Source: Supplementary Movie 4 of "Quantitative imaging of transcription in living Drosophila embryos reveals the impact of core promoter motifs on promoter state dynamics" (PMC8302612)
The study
The authors place different short (100 bp) core promoters, natural or mutated, behind the same snail (sna) enhancer and at the same genomic site, film transcription in living early embryos, and model how each promoter switches between states.

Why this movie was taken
It shows one engineered reporter, snaE<sna+INR<24xMS2-yellow, in which the transcription start region of the sna promoter is replaced with the Initiator (INR) motif of the kr promoter. Red is His2Av-mRFP, marking nuclei. Green is MCP-GFP, which binds MS2 loops in newly made reporter RNA, so a bright green spot marks a site of active transcription. Single panel, ventral side of the embryo, centred on the presumptive ventral midline. The methods give stacks of 30 planes, 0.5 µm apart, one every 3.86 s. The movie begins at the mitosis leading into nuclear cycle 14; the printed clock runs from 00:00:00 to 00:50:10 (h:min:s). No scale bar is visible in the frames supplied.

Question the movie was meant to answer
When, and in which nuclei, does this reporter become transcriptionally active after mitosis, and how does its signal vary over time?

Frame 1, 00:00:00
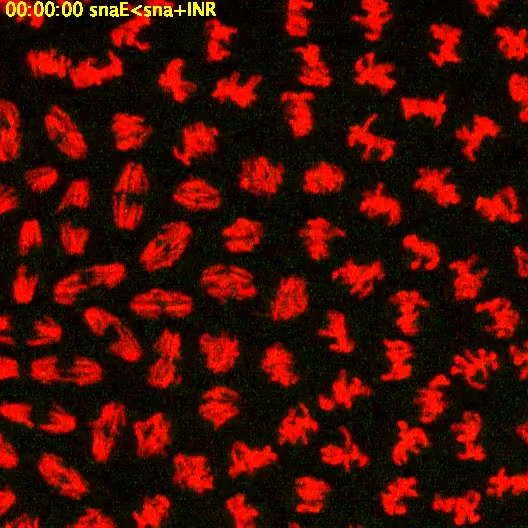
This is the syncytial Drosophila embryo, where nuclei divide almost in synchrony within one shared cytoplasm beneath the surface. On the ventral side, the Dorsal and Twist activators normally drive the sna enhancer in the future mesoderm. Here that enhancer acts on a sna promoter carrying the kr Initiator, a start-site motif that other work shows is recognised by TFIID and often linked to Pol II pausing. Once polymerase transcribes the MS2 repeats, MCP-GFP gathers on the nascent RNA, so each spot will report polymerases engaged at one reporter locus. The experiment asks how quickly, and how steadily, this promoter fires after mitosis.

For now the reporter is silent: no MCP-GFP spot stands out from the diffuse background, as expected when condensed chromosomes shed most transcription machinery and unfinished transcripts are aborted. His2Av-mRFP shows the thirteenth division passing across the embryo as a wave. At one end of the field, sister chromatids have separated into paired anaphase sets, most with arms still trailing; through the middle they are just parting; at the other end, compact chromosomes with projecting arms are still in prometaphase or metaphase. Such waves are known to reflect Cdk1 activity spreading through the cytoplasm. Nuclei at the advanced end should therefore enter cycle 14 first, probably giving them a head start in reactivation.

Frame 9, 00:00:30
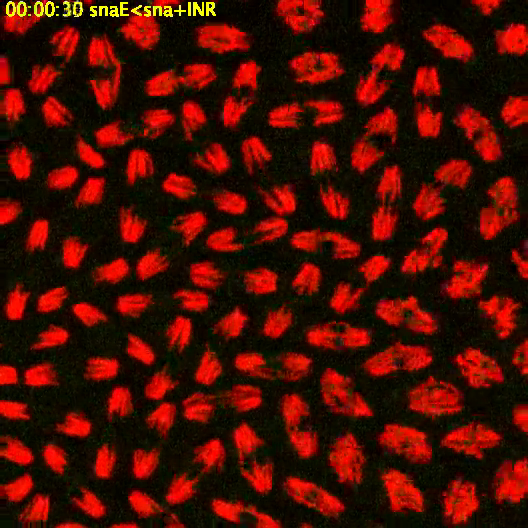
The nuclei are passing through anaphase as a wave, each dividing its replicated chromosomes, reporter locus included, between two daughters. At metaphase exit, APC/C is known to trigger securin and cyclin B destruction, freeing separase to cut cohesin. His2Av-mRFP shows the result: masses that were compact at the start open along their middle, then split into V-shaped sets whose arms trail toward the sister, as expected when spindle microtubules pull centromeres poleward.

The anaphase front, already near mid-field at the start, reaches most of the far end in these 30 s, leaving well-separated daughters at the advanced end and a scattering of unsplit masses at the far end. Most nuclei there began separating so quickly that they had probably already reached metaphase. At this pace the lag across the whole field is somewhat under a minute, a small head start.

No MCP-GFP spot appears. The chromatin is still condensed and probably not yet accessible to the transcription machinery.

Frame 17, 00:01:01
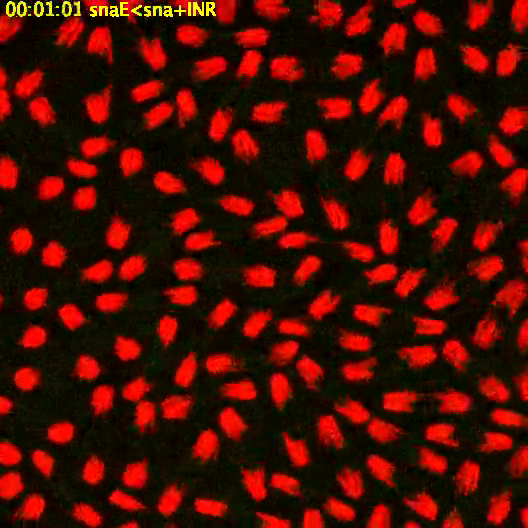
The nuclei are finishing chromosome segregation, and those at the advanced end are moving into telophase. Nuclei at the lagging end that were still unsplit have now divided. His2Av-mRFP shows their daughters moving apart with arms still trailing toward the sister, as expected when spindle elongation adds to the poleward pull. A few pairs are still joined by faint chromatin threads, probably the last long arms to clear the midzone.

At the advanced end, the trailing arms have drawn in and the V-shaped sets have become compact, rounded masses. In other cells, chromosomes compact most in late anaphase, which helps gather them into one nucleus as falling Cdk1 activity lets the envelope reform. I would guess that is beginning here, though the envelope is unlabelled. The wave order therefore persists into mitotic exit.

MCP-GFP still forms no spots: the reporter remains silent while its chromatin is packed this tightly, before any visible decondensation.

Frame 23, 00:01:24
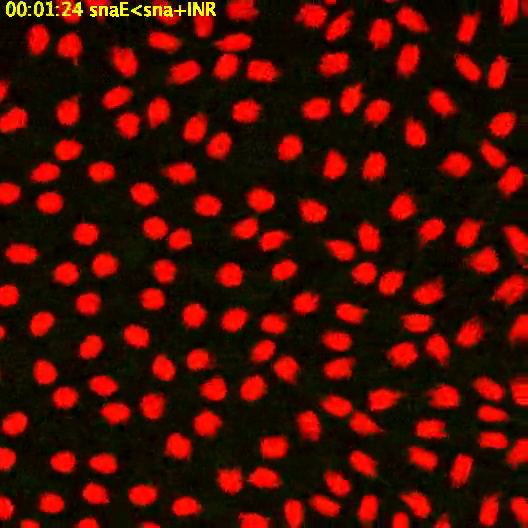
The daughter nuclei are gathering their chromosomes into single compact masses, and this telophase state now spreads from the advanced end through the middle of the field. His2Av-mRFP shows arms that trailed toward the sister being drawn in within about 20 s, leaving smooth, rounded masses. At the lagging end, many sets are still elongated and frayed, so mitotic exit keeps the order of the anaphase wave. Nuclear envelope reformation is probably under way, but neither swelling nor looser chromatin yet signals interphase.

The nuclei also flow together toward the advanced end, moving several times farther there than at the lagging end. This gradient argues against simple drift of the whole embryo. In other syncytial embryos, spindle elongation and cytoskeletal remodelling displace nuclei behind the mitotic wave, and the same push probably acts here.

MCP-GFP still shows no distinct spots, so no reporter transcription is detectable even in the most advanced nuclei.

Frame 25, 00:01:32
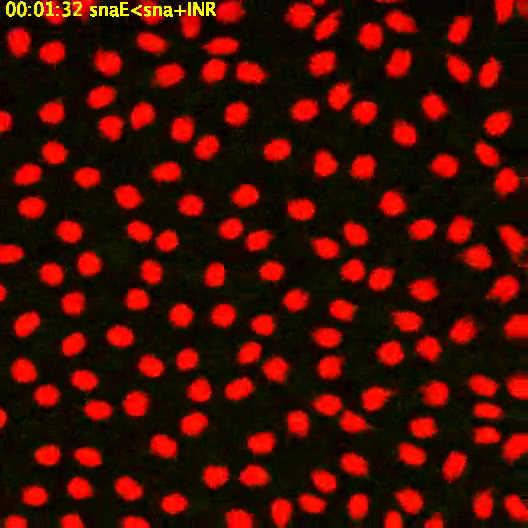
The nuclei are still completing telophase and the syncytial sheet is still being carried toward the advanced end, now fast enough that nuclei there travel more than half their own width in 8 s. Displacement falls off smoothly, to roughly a third as much at the lagging end, so the sheet is being stretched along the wave axis rather than sliding as a block. The advanced nuclei, already compact, are probably being pushed passively by later-dividing neighbours whose spindles are still elongating, with the surrounding cytoplasm and cortex transmitting the force. Whole-embryo drift could add to the movement but would not by itself produce the gradient.

His2Av-mRFP shows rounding advancing toward the lagging side, where several tapered masses have blunted, although a few still keep pointed chromatin tails. No nucleus has clearly swollen or loosened its chromatin.

MCP-GFP remains spotless, so reporter transcription is still not detectable.

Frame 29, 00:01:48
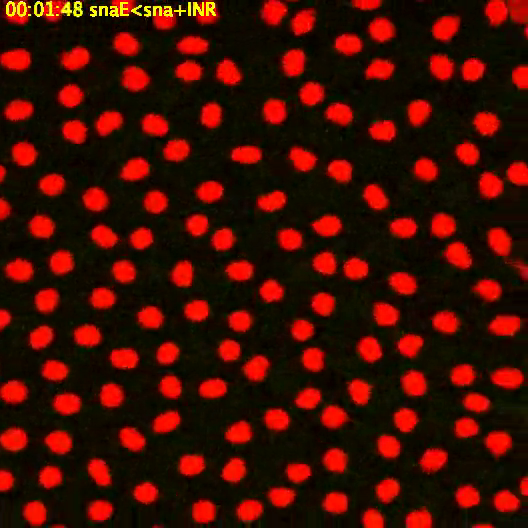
The daughter nuclei have now almost all closed up into compact telophase masses, so the field's division lag of under a minute has nearly disappeared in chromosome shape. His2Av-mRFP shows the last pointed tails shortening into blunt outlines within 16 s, with only a few elongated masses left at the lagging end. The arms are presumably being drawn in as falling Cdk1 activity lets each set gather inside a reforming envelope. One nucleus at the lagging edge is an exception: it trails a thin His2Av-positive strand, so its division may not be complete. The nuclei have not visibly swollen, although His2Av is too saturated to reveal early loosening inside.

The sheet is at its fastest here, moving about two-thirds of a nuclear width in 8 s at the advanced end. That end then begins to slow while the lagging end picks up slightly, so the crest of movement shifts just inward from the advanced edge, although the advanced half is still the fastest. This fits a displacement wave trailing the mitotic wave, as seen after anaphase in other fly embryos (PMC3813724), probably driven by spindle elongation and cytoskeletal relaxation.

MCP-GFP shows no spots, so no nucleus has detectably restarted the reporter.

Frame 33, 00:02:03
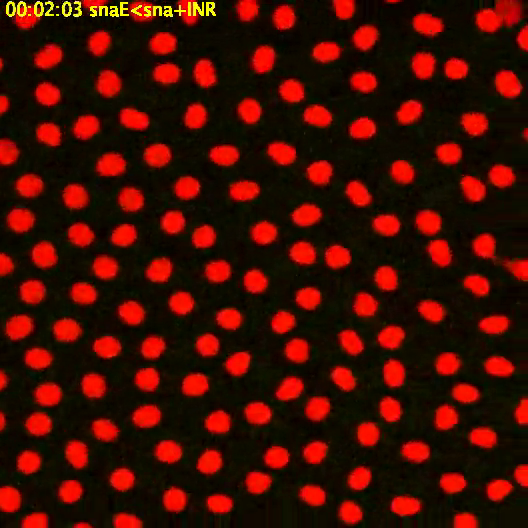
The first signs of interphase may be appearing at the advanced end. Several nuclei there look slightly larger and rounder, and His2Av-mRFP is a little less solid inside them, as expected if chromatin begins to loosen while a resealed envelope imports protein. The change is small and the signal near saturation, so this is tentative. Lagging-end nuclei remain dense and mostly oval.

The sheet still moves toward the advanced end, by about four-fifths of a nuclear width in 15 s through the advanced and middle regions and roughly half a width at the lagging edge. The flow is thus becoming more uniform, with less stretching along the wave axis, and its crest has now reached mid-field.

At the lagging edge, the trailing His2Av-positive strand is now seen to run between two nuclei as the second is carried into the field, possibly an unresolved chromatin bridge between sisters. In other embryos, such nuclei are often dropped from the surface layer.

MCP-GFP shows no spots. Any early loosening therefore precedes detectable reporter transcription.

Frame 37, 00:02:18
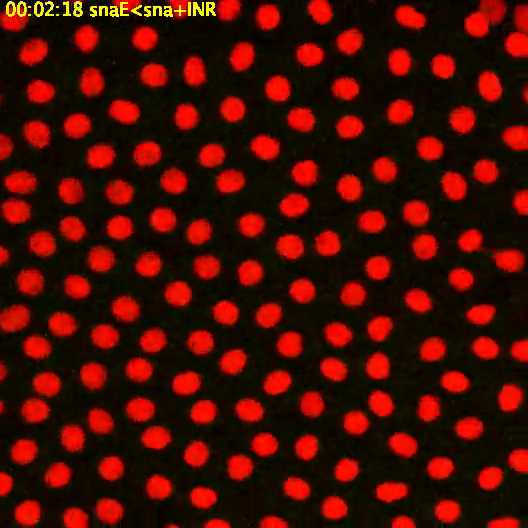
The nuclei are now moving into early interphase, and the chromatin loosening I called tentative is better supported. His2Av-mRFP has become mottled and dimmer inside many nuclei at the advanced end and now in part of the middle, while their outlines round up and enlarge slightly. Nuclei at the lagging end are still denser, but many are plumper and less elongated. Decondensation therefore follows the mitotic wave, probably as resealed envelopes import protein and condensin activity falls.

The sheet's flow has slowed and its gradient has reversed: advanced-end nuclei move less than half a width in 15 s, lagging-end nuclei somewhat more. The sheet is therefore mildly compressing along the wave axis, as expected if the displacement wave has reached the late-dividing side.

The strand between the two lagging-edge nuclei is thinner and fainter, so the possible bridge may be resolving.

MCP-GFP shows no spots: visible loosening still precedes detectable reporter transcription.

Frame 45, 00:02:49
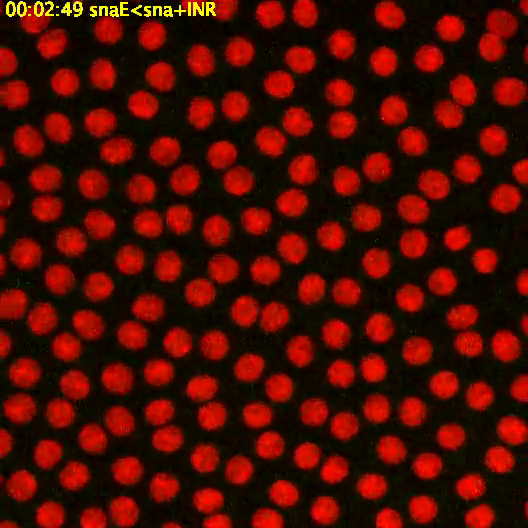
The nuclei have entered interphase across the whole field. Most are rounder and clearly larger than 30 s ago, while His2Av-mRFP is dimmer and patchier inside them. Enlargement with dimming fits histone-bound DNA spreading through an expanding nucleus; bleaching alone would not enlarge them. Lagging-end nuclei remain somewhat smaller and brighter, so the wave order persists faintly. Many nuclei keep a brighter patch, possibly chromatin that is still compact.

The sheet is now recoiling. Nuclei at the advanced end reverse and return by almost a nuclear width, mostly in the last 15 s, while mid-field nuclei barely move and lagging-end nuclei still travel toward the advanced end. This convergence goes beyond the mild compression noted earlier. Similar back-and-forth movements in other syncytial embryos are attributed to cytoskeletal restoring forces.

The possible bridge is no longer visible. Its two nuclei remain at the surface, smaller and denser than their neighbours.

MCP-GFP shows no convincing nuclear spots, so visible decondensation still precedes detectable reporter transcription.

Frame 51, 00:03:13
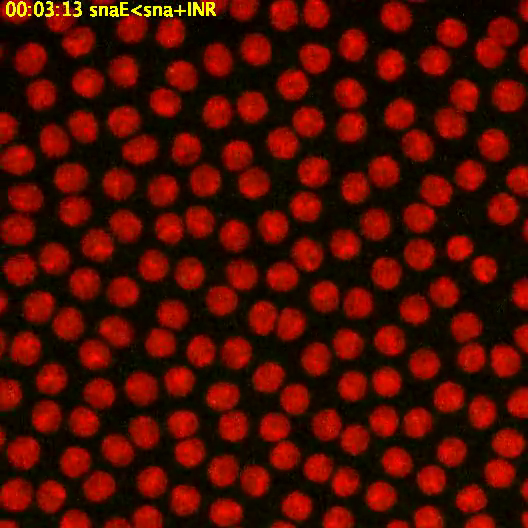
The nuclei keep decondensing their chromatin as the sheet's recoil spreads from the advanced end toward the lagging end. His2Av-mRFP dims and becomes patchier in nearly every nucleus, with slight further swelling. Lagging-end nuclei now largely share this texture, so the wave order is fading, except that the two nuclei from the possible bridge remain small and bright, though rounder.

Advanced-end nuclei return steadily, by about four-fifths of a width in 24 s. Mid-field nuclei, barely moving before, accelerate to cover about half a width. Those at the lagging end stop, and some begin to turn back in the last 8 to 16 s. This delayed reversal fits elastic recoil following the displacement wave, probably through the actin cortex and microtubules.

A faint diffuse MCP-GFP haze may be appearing inside some nuclei, which could be nuclear import of free coat protein, but the dimmer His2Av could simply unmask it. No spot persists, so reporter transcription remains undetected.

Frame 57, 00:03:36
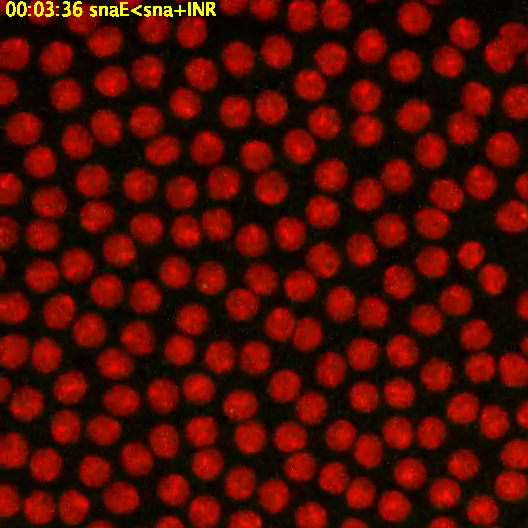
The first nuclei are probably restarting the reporter, though only weakly. In two nuclei between the advanced end and mid-field, a small MCP-GFP focus travels with the nucleus and stays above background for about 15 to 25 s, one of them brightening slightly by 00:03:36. That persistence fits nascent RNA held at the locus better than noise, although both foci are weak and need to brighten to be convincing. A third nucleus, nearer the advanced end, shows a focus that flickers in and out. If real, polymerase probably initiated tens of seconds earlier, since it must transcribe enough MS2 loops to be detected. Nearly all other nuclei remain spotless, so activation is not starting in step despite the short mitotic lag.

His2Av-mRFP keeps dimming and evening out as chromatin opens. The two former bridge nuclei are still smaller, but now less bright.

The recoil now involves the whole sheet: nuclei return by about two-thirds of a width at the advanced end and roughly a third to a half at the lagging end, completing the delayed reversal.

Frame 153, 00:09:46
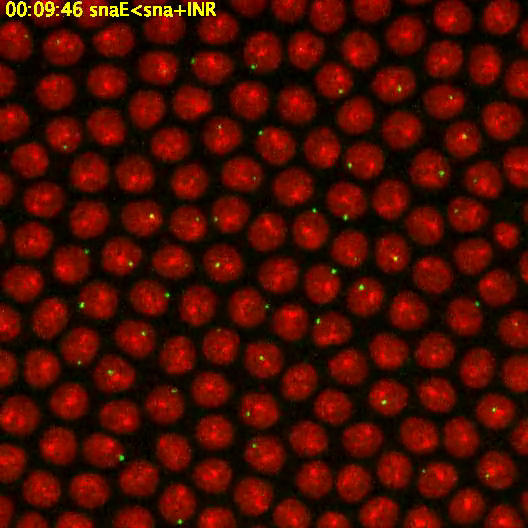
The reporter has switched on nucleus by nucleus. The first sustained MCP-GFP site is present from about 00:04:07 and bright by 00:04:30; about five sites are visible at 00:04:37, a dozen or so by 00:05:10 and about 40% of nuclei by 00:09:46, generally one per nucleus. Active nuclei sit beside silent ones, and start time shows no relation to position along the mitotic wave, so the short mitotic head start does not set the order. Each promoter probably passes slow random steps, perhaps including Initiator-linked pausing, before it fires. Several sites stay visible for three minutes or more while varying in brightness, which suggests repeated initiation, though brief silences could be missed. The two weak foci seen at 00:03:36 fade within 15 to 40 s, so these were at most short early bursts. The site that becomes the first lasting one had flickered weakly since 00:03:13.

The sheet's recoil stops near 00:04:10, short of a full return. The nuclei then keep enlarging and space out more evenly. His2Av-mRFP dims but retains a bright patch, probably clustered heterochromatin; many reporter sites lie away from it, near the nuclear edge. One former bridge nucleus has grown, while the other stays small and silent, probably damaged by the faulty division.

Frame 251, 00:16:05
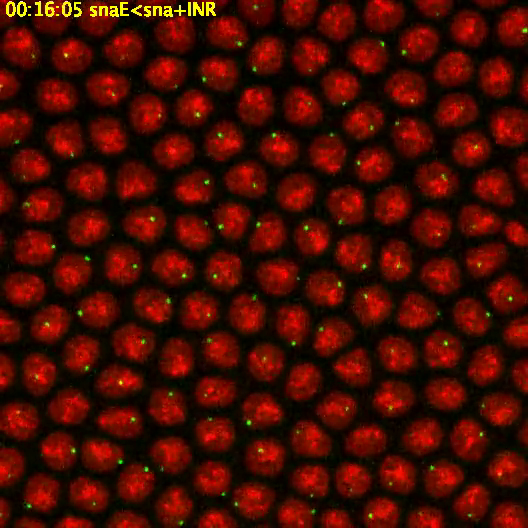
The reporter keeps recruiting nuclei one by one: MCP-GFP now marks just over three-quarters of them, up from about 40% six minutes ago. Late starters are scattered among long-active neighbours, and individual sites are no brighter on average, so total output rises mainly because more promoters fire. This spread continues to fit slow, random steps before first initiation in each nucleus.

Active promoters also fluctuate. On the late-dividing side, one site weakens over about three minutes, is barely detectable for some 15 s around 00:13:53 and is bright again a minute later; a weak site nearby disappears after 00:10:48 and is not seen again. Polymerase release has probably paused long enough for most nascent RNA to clear, although Initiator-linked pausing cannot be separated here from another inactive state. A few foci briefly look double, possibly replicated sister copies.

His2Av-mRFP becomes clumpier as nuclei stop enlarging, and some turn angular or teardrop-shaped, perhaps as cytoskeletal forces reshape them before cellularization. The clearest wedges border the small former bridge nucleus and taper toward it, as if filling space it leaves. That nucleus remains silent.

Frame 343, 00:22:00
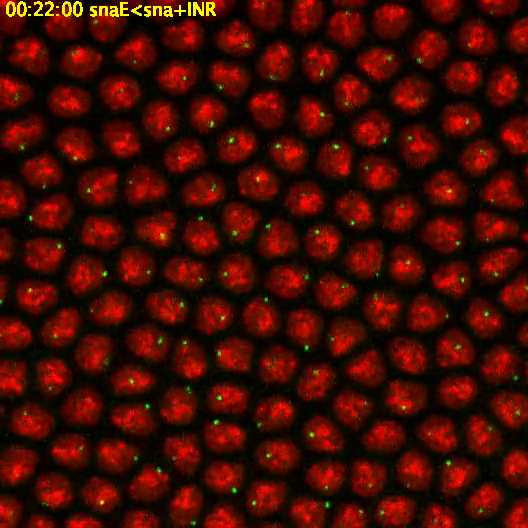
The reporter is shifting from recruiting new nuclei to maintaining output in those already active. MCP-GFP now marks nearly nine-tenths of nuclei, a gain of about a tenth. Late starters still appear among active neighbours: on the early-dividing side, one nucleus first shows a weak site around 00:18:00 that strengthens by 00:20:04, while another appears near 00:20:04. About one nucleus in ten has shown no site yet, so its promoter may still be passing slow steps before initiation.

Many active sites persist for all six minutes but vary in strength. One nearby dims, recovers and dims again, as expected if initiation keeps resuming before all nascent RNA clears. Typical sites are about a tenth dimmer than at 00:16:05, so output per active promoter seems steady or slightly lower, although bleaching may contribute. Several foci look double or elongated, probably replicated sister copies.

His2Av-mRFP texture changes little, though nuclear outlines shrink slightly. The small former bridge nucleus has almost left the field.

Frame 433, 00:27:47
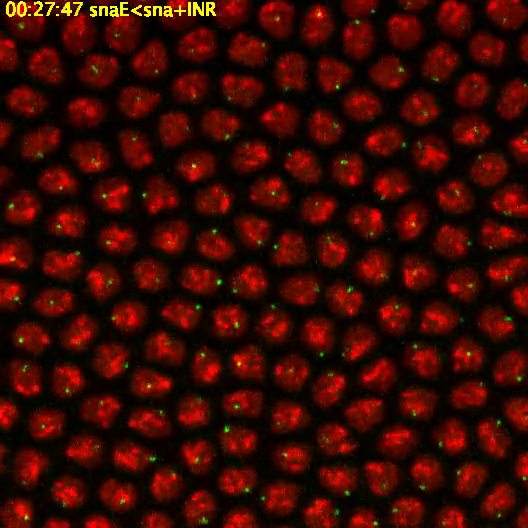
The reporter is now mostly maintaining output, with recruitment nearly exhausted. MCP-GFP marks about nine-tenths of nuclei, little changed over this interval. A few of the last silent nuclei still start: one gains a weak focus around 00:23:55 that is clearer at 00:24:57 but never becomes strong, while another first fires after 00:25 and becomes bright. Some promoters therefore probably still take their first slow steps this late.

Established sites keep fluctuating independently. One nucleus almost loses its focus at 00:22:54, brightens by 00:24:57, peaks near 00:25:51 and then weakens; another that was bright at 00:22:00 dims over about three minutes and partly recovers. Because nearby promoters share similar activators yet rise and fall out of step, the switching is probably local to each promoter. Several foci still look double or elongated, so replicated sister copies may also contribute separately to this variation.

His2Av-mRFP remains clumpy, and nuclear outlines become slightly narrower. This may be early apical-basal elongation, known to accompany cellularization, but depth is not visible here.

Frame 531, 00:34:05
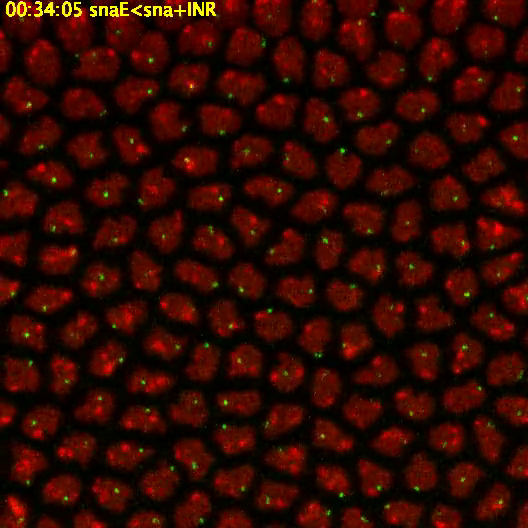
The reporter remains broadly active, with promoters pulsing independently rather than shutting down together. MCP-GFP marks a little over nine-tenths of nuclei; any small gain is within counting error, partly because foci stand out better against dimmer His2Av. In one nucleus a barely visible focus strengthens from about 00:29:51, stays strong through 00:31:54, then weakens by 00:34:05. A nearby focus weakens around 00:33:04 and recovers within a minute. Such swings fit initiation resuming before all nascent RNA clears, although replicated sister copies may fire separately within one focus.

His2Av-mRFP drops abruptly in every part of the field within 8 s, near 00:30:25, broad clumps giving way to more even chromatin with small bright patches, often near the nuclear edge. MCP-GFP foci keep their brightness through this step. Bulk chromatin cannot remodel that fast in all nuclei at once, so the sampled depth almost certainly shifted, leaving apical heterochromatin, known at this stage (PMC8116211), partly outside the stack. Nuclei also look more angular, probably as cellularization reshapes them, but they keep their neighbours and show no convergence toward the midline, so ventral furrow formation is not evident.

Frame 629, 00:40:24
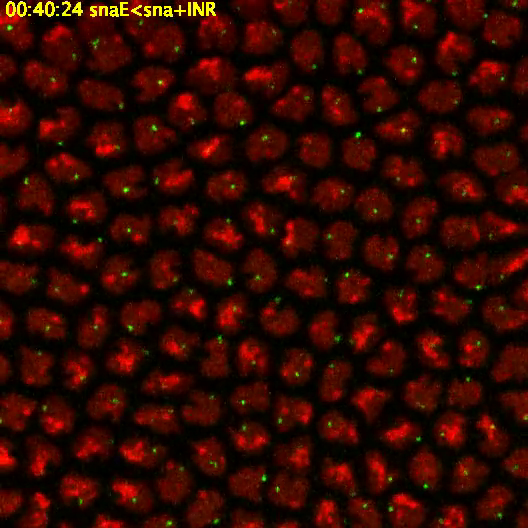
The reporter keeps running in most nuclei with no coordinated shutdown. MCP-GFP still marks nearly nine-tenths, and individual promoters keep pulsing. One focus fades between 00:35:07 and 00:36:17, looks double at 00:37:18 and is strong by 00:38:20, while another peaks at 00:37:18 and then weakens. Another stays clearly visible throughout. The double stage again fits replicated sister copies.

His2Av-mRFP regains broad bright patches, first in a few nuclei around 00:35 to 00:37, then in most by 00:40:24. This supports the reading that the 00:30 drop reflected sampled depth. Because the return is gradual and adjacent nuclei regain the patches at different times, a stack shift alone is not enough; nuclei probably also move individually in depth, or their heterochromatin compacts further. Many outlines are notched, perhaps from microtubules indenting the envelope, as known in cycle 14.

The sheet slides about half a nuclear width at the early-dividing end and about a quarter at the other, where a few wedge-shaped nuclei still crowd the edge, as they have since about 00:16. No convergence along a midline is visible.

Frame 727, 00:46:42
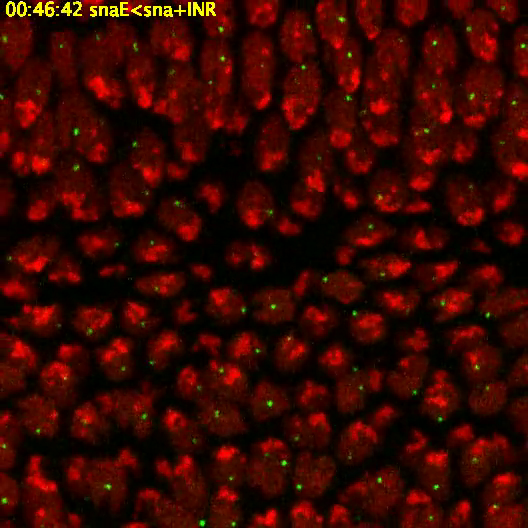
The ventral cells have begun gastrulation, and the presumptive mesoderm is folding inward as the ventral furrow. Movement starts before crowding shows: from about 00:40:30 to 00:41:10 the nuclei of one flank begin drifting toward the midline, slowly at first and fastest near 00:44:20, at over half a nuclear width in 40 s, although the lattice still looks nearly regular at 00:42:27. By 00:44:31 a midline band is crowded, its nuclei squeezed into slivers lying along the midline, and by 00:46:42 gaps open there as nuclei leave the sampled depth. In other embryos, Twist and Snail drive apical actomyosin contraction through Rho signalling, shifting nuclei basally and pulling neighbours in; the same probably happens here. The moving flank's nuclei appear much longer, with bright His2Av patches facing the furrow. The opposite flank barely moves until late and shows a weaker mirror image, so part of the one-sided flow may be the whole embryo rolling. If these patches are apical heterochromatin, the cells are tilting inward and exposing their long axis.

From about 00:44:30, tissue at the early-dividing end also starts to slide along the midline toward the other end.

MCP-GFP foci persist in many visible nuclei, so folding does not require reporter shutdown, but sinking and overlap make active fractions unreliable.

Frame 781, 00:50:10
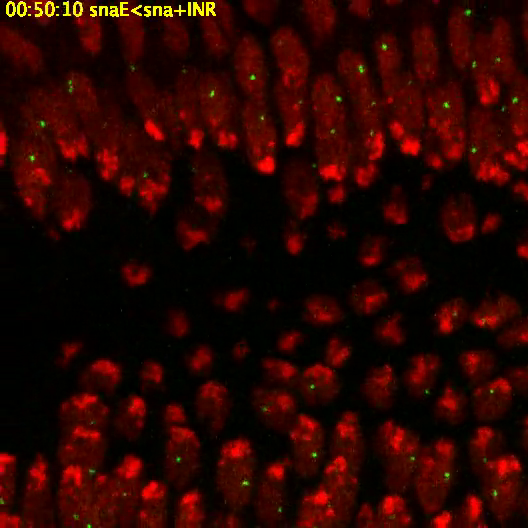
The ventral furrow is deepening, carrying mesoderm cells out of the sampled depth. Midline nuclei shrink to small His2Av-bright remnants and then vanish, opening a gap that widens mainly from one end, while the other end keeps many rounded nuclei. Both flanks now show elongated nuclei whose bright patches face the furrow, so the mirror image that was weak before is much clearer. Bright caps persisting as the dimmer nuclear bodies disappear support apical heterochromatin remaining in view while nuclei move basally.

MCP-GFP foci are lost mostly from these shrinking nuclei; flank nuclei still seen lengthwise often keep theirs, usually well away from the furrow-facing patch. Loss from view is therefore the simpler explanation than promoter shutdown, though repression in sinking cells cannot be excluded.

Throughout this interval, tissue at the more open end slides along the midline toward the other end, by about three nuclear widths in all and fastest after 00:48, while the other end barely moves until the last half-minute or so. The sheet is thus being compressed along the midline. This could be uneven furrow pull or early axial tissue movement; a rigid shift of the embryo would move both ends alike.

